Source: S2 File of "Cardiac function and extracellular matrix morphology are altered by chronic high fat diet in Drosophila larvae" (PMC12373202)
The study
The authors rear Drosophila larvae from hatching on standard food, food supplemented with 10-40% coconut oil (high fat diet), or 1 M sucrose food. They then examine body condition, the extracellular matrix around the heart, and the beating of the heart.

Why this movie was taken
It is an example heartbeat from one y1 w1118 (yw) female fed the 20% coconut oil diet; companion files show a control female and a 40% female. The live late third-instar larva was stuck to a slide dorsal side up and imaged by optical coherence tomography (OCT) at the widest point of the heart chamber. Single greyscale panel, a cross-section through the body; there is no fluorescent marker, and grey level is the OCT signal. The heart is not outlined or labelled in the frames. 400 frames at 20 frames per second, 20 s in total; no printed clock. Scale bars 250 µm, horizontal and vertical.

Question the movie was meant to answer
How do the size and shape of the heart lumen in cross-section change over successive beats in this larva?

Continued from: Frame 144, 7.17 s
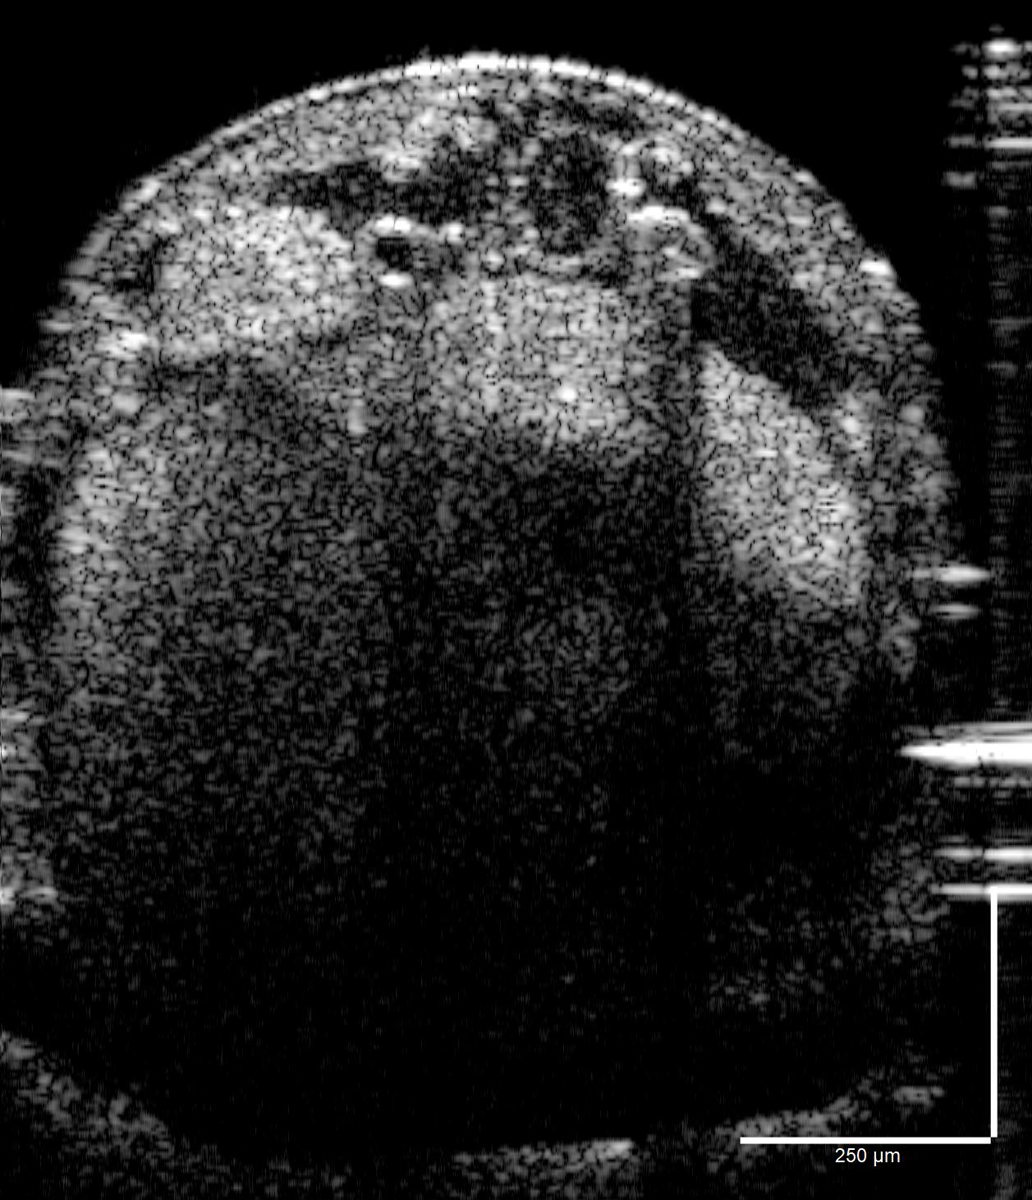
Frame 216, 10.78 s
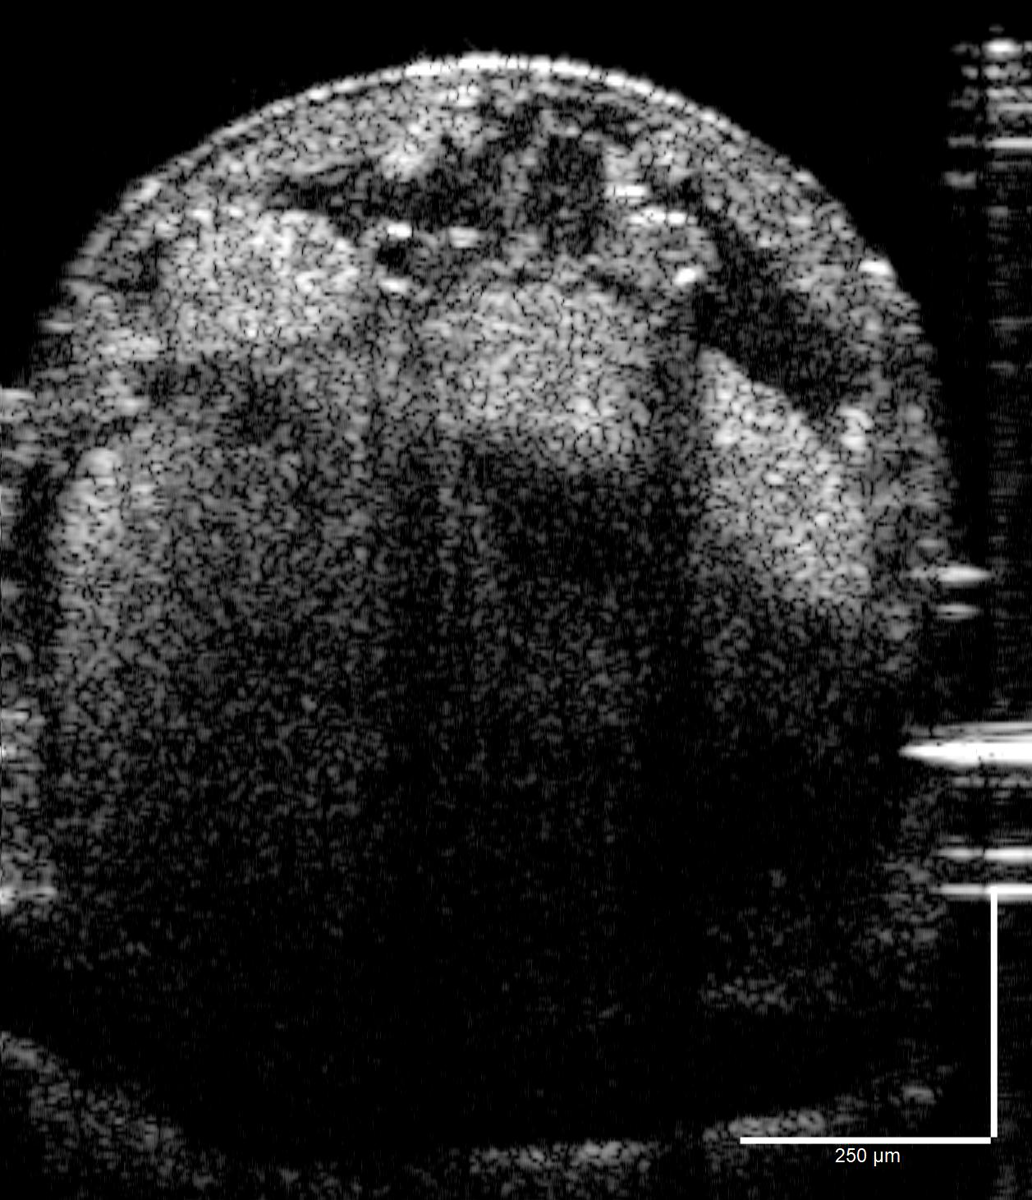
The heart keeps beating, but weakens and changes shape. From 7.2 to 8.7 s it contracts about every half second, the ventral wall rising by roughly 10 µm each time. After that the strokes become small and less regular up to about 10.7 s. The cardiomyocytes may be contracting less strongly, or the contraction may be less synchronous in this plane; the movie cannot separate these.

Around 9.9-10.8 s the lumen also becomes narrower, about 85 µm instead of 95, with little loss of height, as the wall beside the lateral tracheal trunk leans inward. This is a slow shift, so it is more likely a change of tone or pressure from neighbouring tissue than a single beat.

The wall facing the neighbouring dark space is blurred at 10.28 s, forms a distinct arch around 10.48-10.63 s, and is lost again at 10.78 s, when vertical streaks fill the lumen's edge. Both blurred moments fall near the small phase of weak beats about half a second apart, so moving wall or hemolymph may cause the blur. The lumen never nearly closes, and its full size shows no lasting change.

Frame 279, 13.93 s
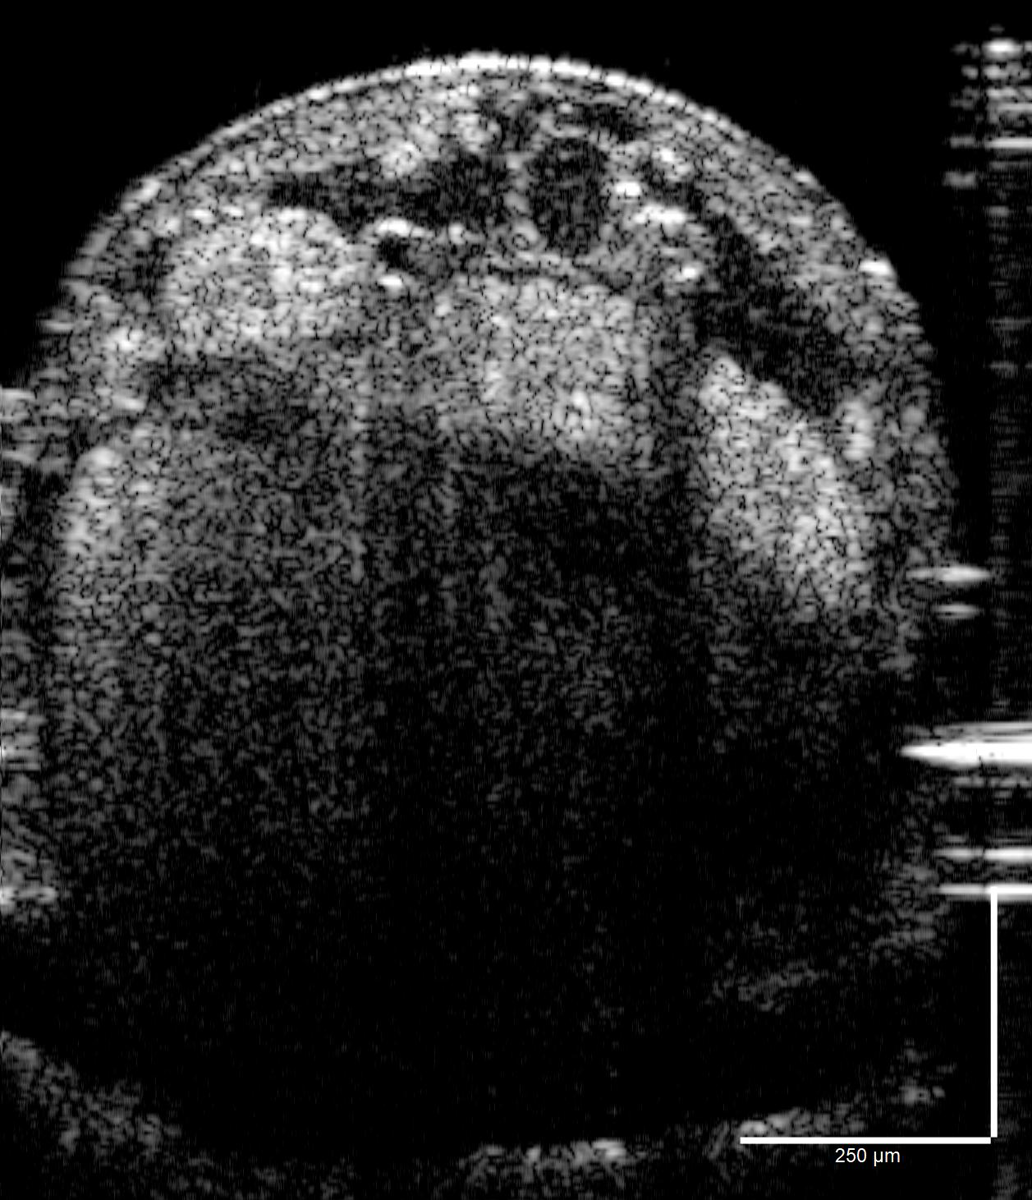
The heart regains a clearer beat. Just after 10.8 s the narrowed chamber reopens, reaching its full area again by about 11.7 s, so the lateral narrowing was reversible. The strokes stay small until about 12.5 s. From 12.8 s they grow, with contractions near 12.83, 13.38 and 13.88 s, about half a second apart.

The last cycle is well seen. The lumen is about 120 µm tall at 13.43 s, fills to about 131 µm by 13.63 s, and shortens again to about 119-120 µm by 13.88-13.93 s, losing about 15% of its area. The ventral wall rises about 10 µm and the wall toward the neighbouring dark space moves in by a similar amount, while the dorsal wall stays nearly fixed. This one-sided stroke suggests that cardiomyocyte shortening is expressed mainly where the tube is freest to move, though weak contraction of the rest of the ring is possible.

A thin cleft over the probable fat body is clearer while the chamber is short, as if the heart lifts from the tissue beneath. The wall is distinct at this small phase and blurred at 13.53 s during filling, so blur alone does not mark systole.

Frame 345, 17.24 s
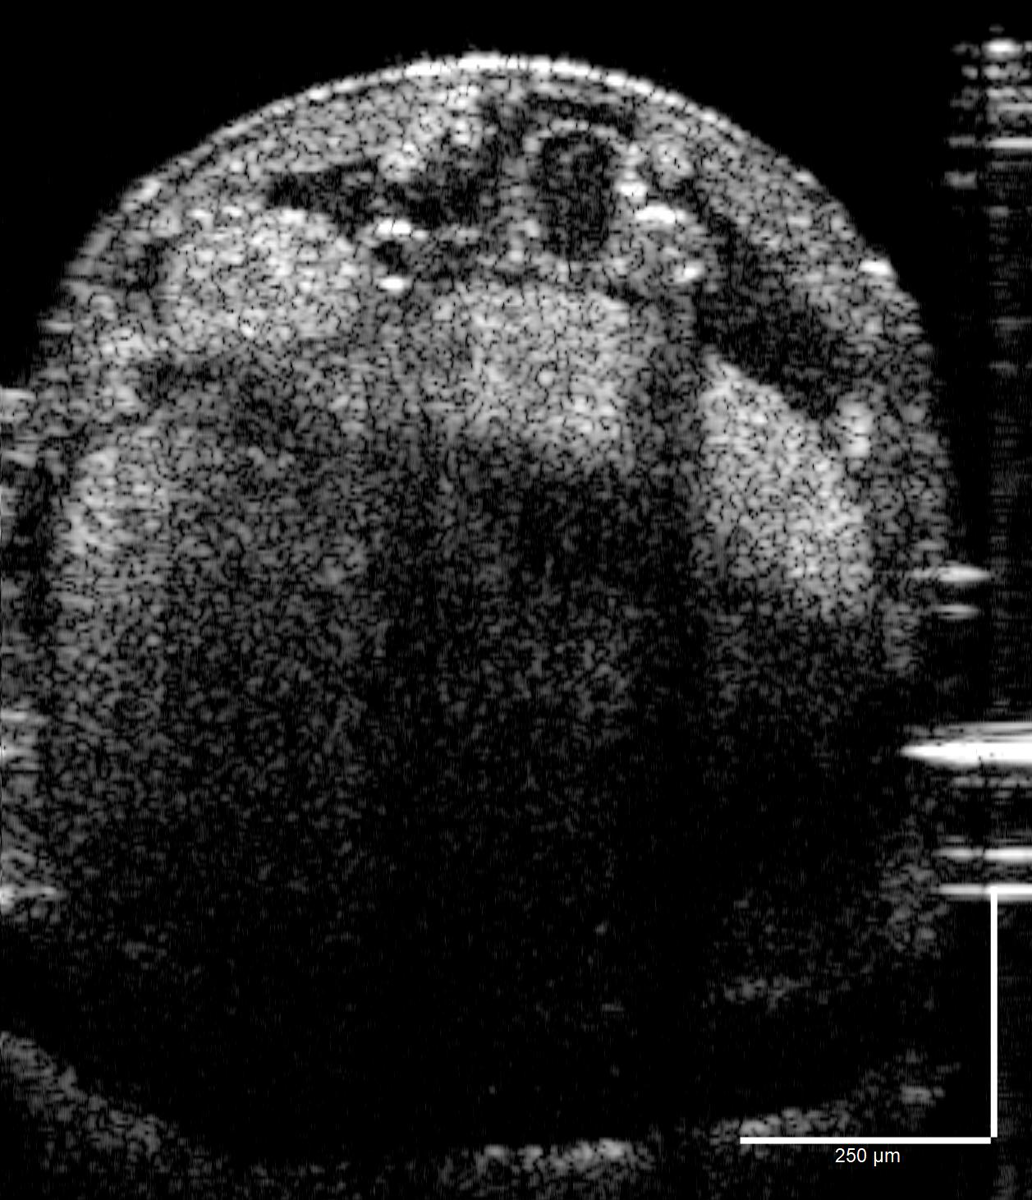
The heart now beats regularly but shallowly. Contractions recur every 0.45-0.55 s from 13.93 to 17.24 s, about 2 per second, so the pacemaker rhythm is steady even though each stroke is small. In each cycle the lumen shortens by roughly 12 µm, under a tenth of its height, and its width changes little. The ventral wall and the wall toward the neighbouring dark space do most of the moving.

The best-resolved cycle runs from about 122 µm tall at 16.78 s to 140 µm at 17.08 s, then narrows again as the wall toward the neighbouring dark space moves in by 17.24 s. The distinct dorsal arch hardly shifts.

The cleft above the probable fat body is hardest to see at 16.99-17.04 s, when the ventral wall sits lowest, and is clearer by 17.24 s. The filling chamber therefore seems to settle on the tissue below. That tissue and the probable tracheal trunk beyond the neighbouring dark space move with the beat, but only by about 3 µm, while the cuticle stays still, so the heart more likely drives its neighbours than the reverse. Weak muscle, stiff matrix or slack suspension could all give such a beat.

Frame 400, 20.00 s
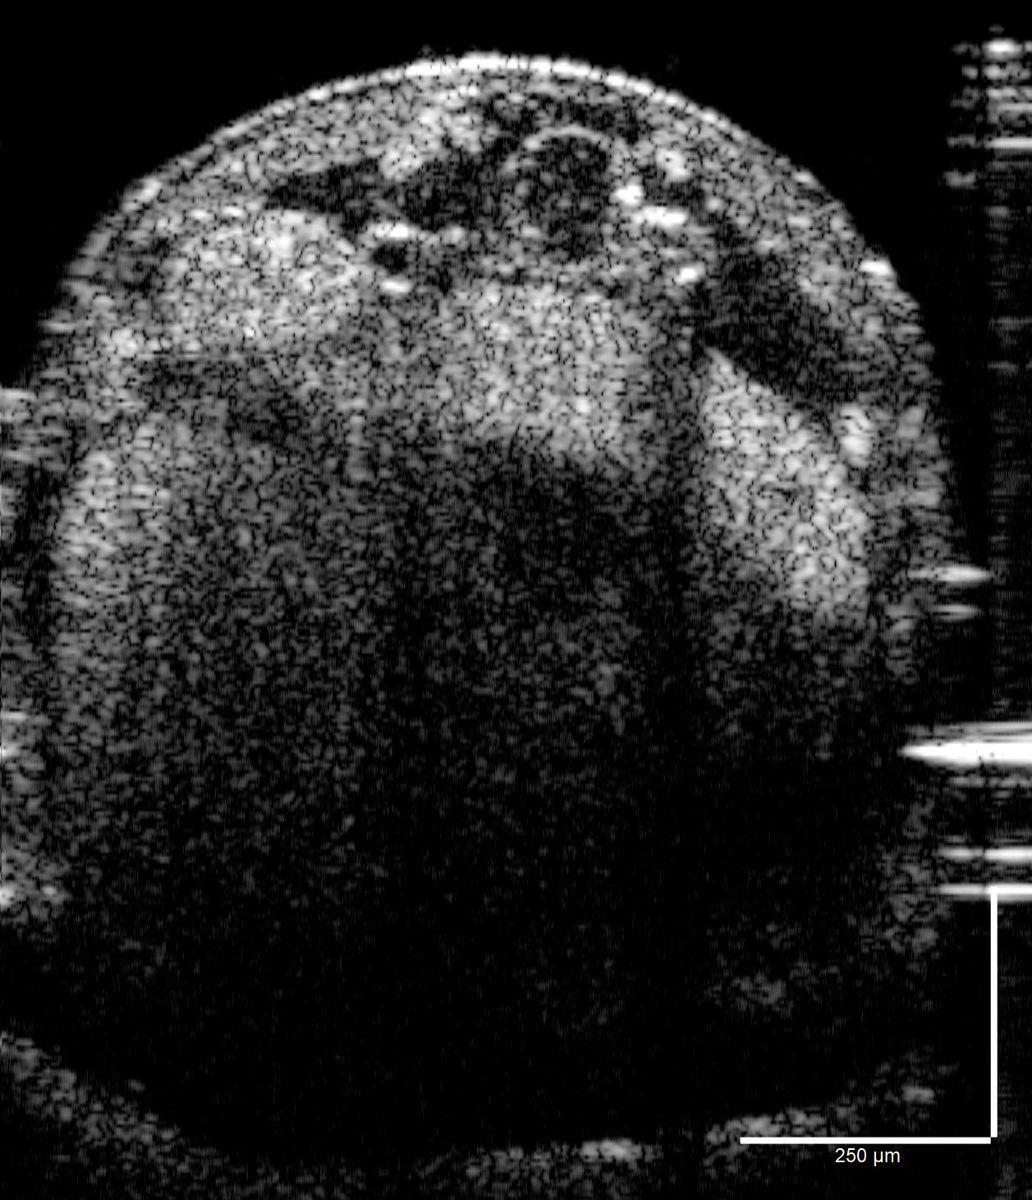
The heart ends the movie still beating steadily and weakly. Contractions near 17.69, 18.19, 18.64, 19.14 and 19.54 s keep the rhythm at about 2.1 per second, and the chamber is contracting again in the last frame. Cardiomyocytes probably shorten a little, then the alary muscles and matrix re-extend the tube.

The last cycle shows the usual form. The lumen is about 125 µm tall at 19.65 s, fills to 138 µm by 19.75-19.85 s, and is back to about 128 µm at 20.00 s. The ventral wall does most of this, helped by the wall toward the neighbouring dark space. The lateral wall tends to move slightly the other way, so part of the stroke is a sideways sway of the tube and does not expel hemolymph.

The cleft below is visible up to 19.70 s, lost when the lumen is tallest, and partly back by 19.95 s, in step with the wall.

Each beat removes only about a tenth of the lumen's area in this plane, so the volume ejected here is probably small. The chamber's full size has not drifted. Whether diet, stiffness or this animal's state causes the weak beat cannot be told from one larva.

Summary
The larval heart is a cardiomyocyte tube that ejects hemolymph as its circular myofibrils shorten, then refills as alary muscles and matrix re-extend it. Here the thin-walled oval between the probable tracheal trunks is the heart: its closed wall beats about 2.1 times per second. The beat is shallow and one-sided. The ventral wall and the wall toward the neighbouring dark space move in by about 10-15 µm, the dorsal wall moves only a few micrometres, and the lumen never nearly closes.

Two slower events are superimposed. Around 1.65-2.0 s the lumen loses about a quarter of its area, and from 4.6 to 5.85 s it stays reduced by about 14% before reopening quickly. The beat fades between about 2.5 and 3.9 s and is small from about 9 to 12.5 s. It is most regular from about 13 s to the end. The full size of the chamber does not drift.

In that regular stretch, the cleft beneath the lumen's centre narrows as the chamber fills and opens as it shortens. In the first seconds this link is too weak to establish.

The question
The movie answers it for this larva. In a typical beat of the regular stretch, the lumen goes from about 138 to 126 µm tall, with width near 95 µm and little changed. Height falls by 8-9% and area by about 11%. The lumen stays an upright oval throughout, becoming slightly shorter and losing its lower corner toward the neighbouring dark space.

The companion control heart (S1 File) beats about 3.3 times per second; its nearly round ring shrinks by about a third in both directions and by more than half in area. The 40% larva (S3 File) beats about 2.5 times per second, mainly from side to side, with little change in height. The 20% larva's beat is therefore weaker than the control's and also mostly in one direction, but a different one from the 40% larva's. These are single animals, so they illustrate a possible diet effect and cannot prove one. Published control larvae average about 2.5-3.3 beats per second [PMC3003684].

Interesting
1. The beat is regular although each stroke is small, so the rhythm seems better preserved than the wall's movement. Weak myofibrils, stiff matrix or altered suspension could each do this. I am confident of the weak stroke, not of its cause. Calcium imaging in cardiomyocytes during OCT would show whether activation is normal, and softening the matrix would test stiffness.

2. The ventral wall moves more than the dorsal wall, and the lateral wall tends to move the opposite way, so part of each beat is sway. The tissue below and the probable tracheal trunk on the far side of the neighbouring dark space move in step by only about 3 µm, which suggests the heart pulls on them through its attachments. Alary muscles loop around tracheal branches on their way to the heart [PMC10822924], a plausible link. Cutting an alary muscle on one side would test it.

3. The slow narrowings at 1.65-2.0 and 4.6-5.85 s involve the ventral and lateral walls most, and small beats continue during the second. They could be a rise in cardiomyocyte tone, pressure from neighbouring tissue, or tissue crossing the plane. I am sure the narrowings occurred, but not of their cause. Volumetric OCT with a labelled heart would separate these.

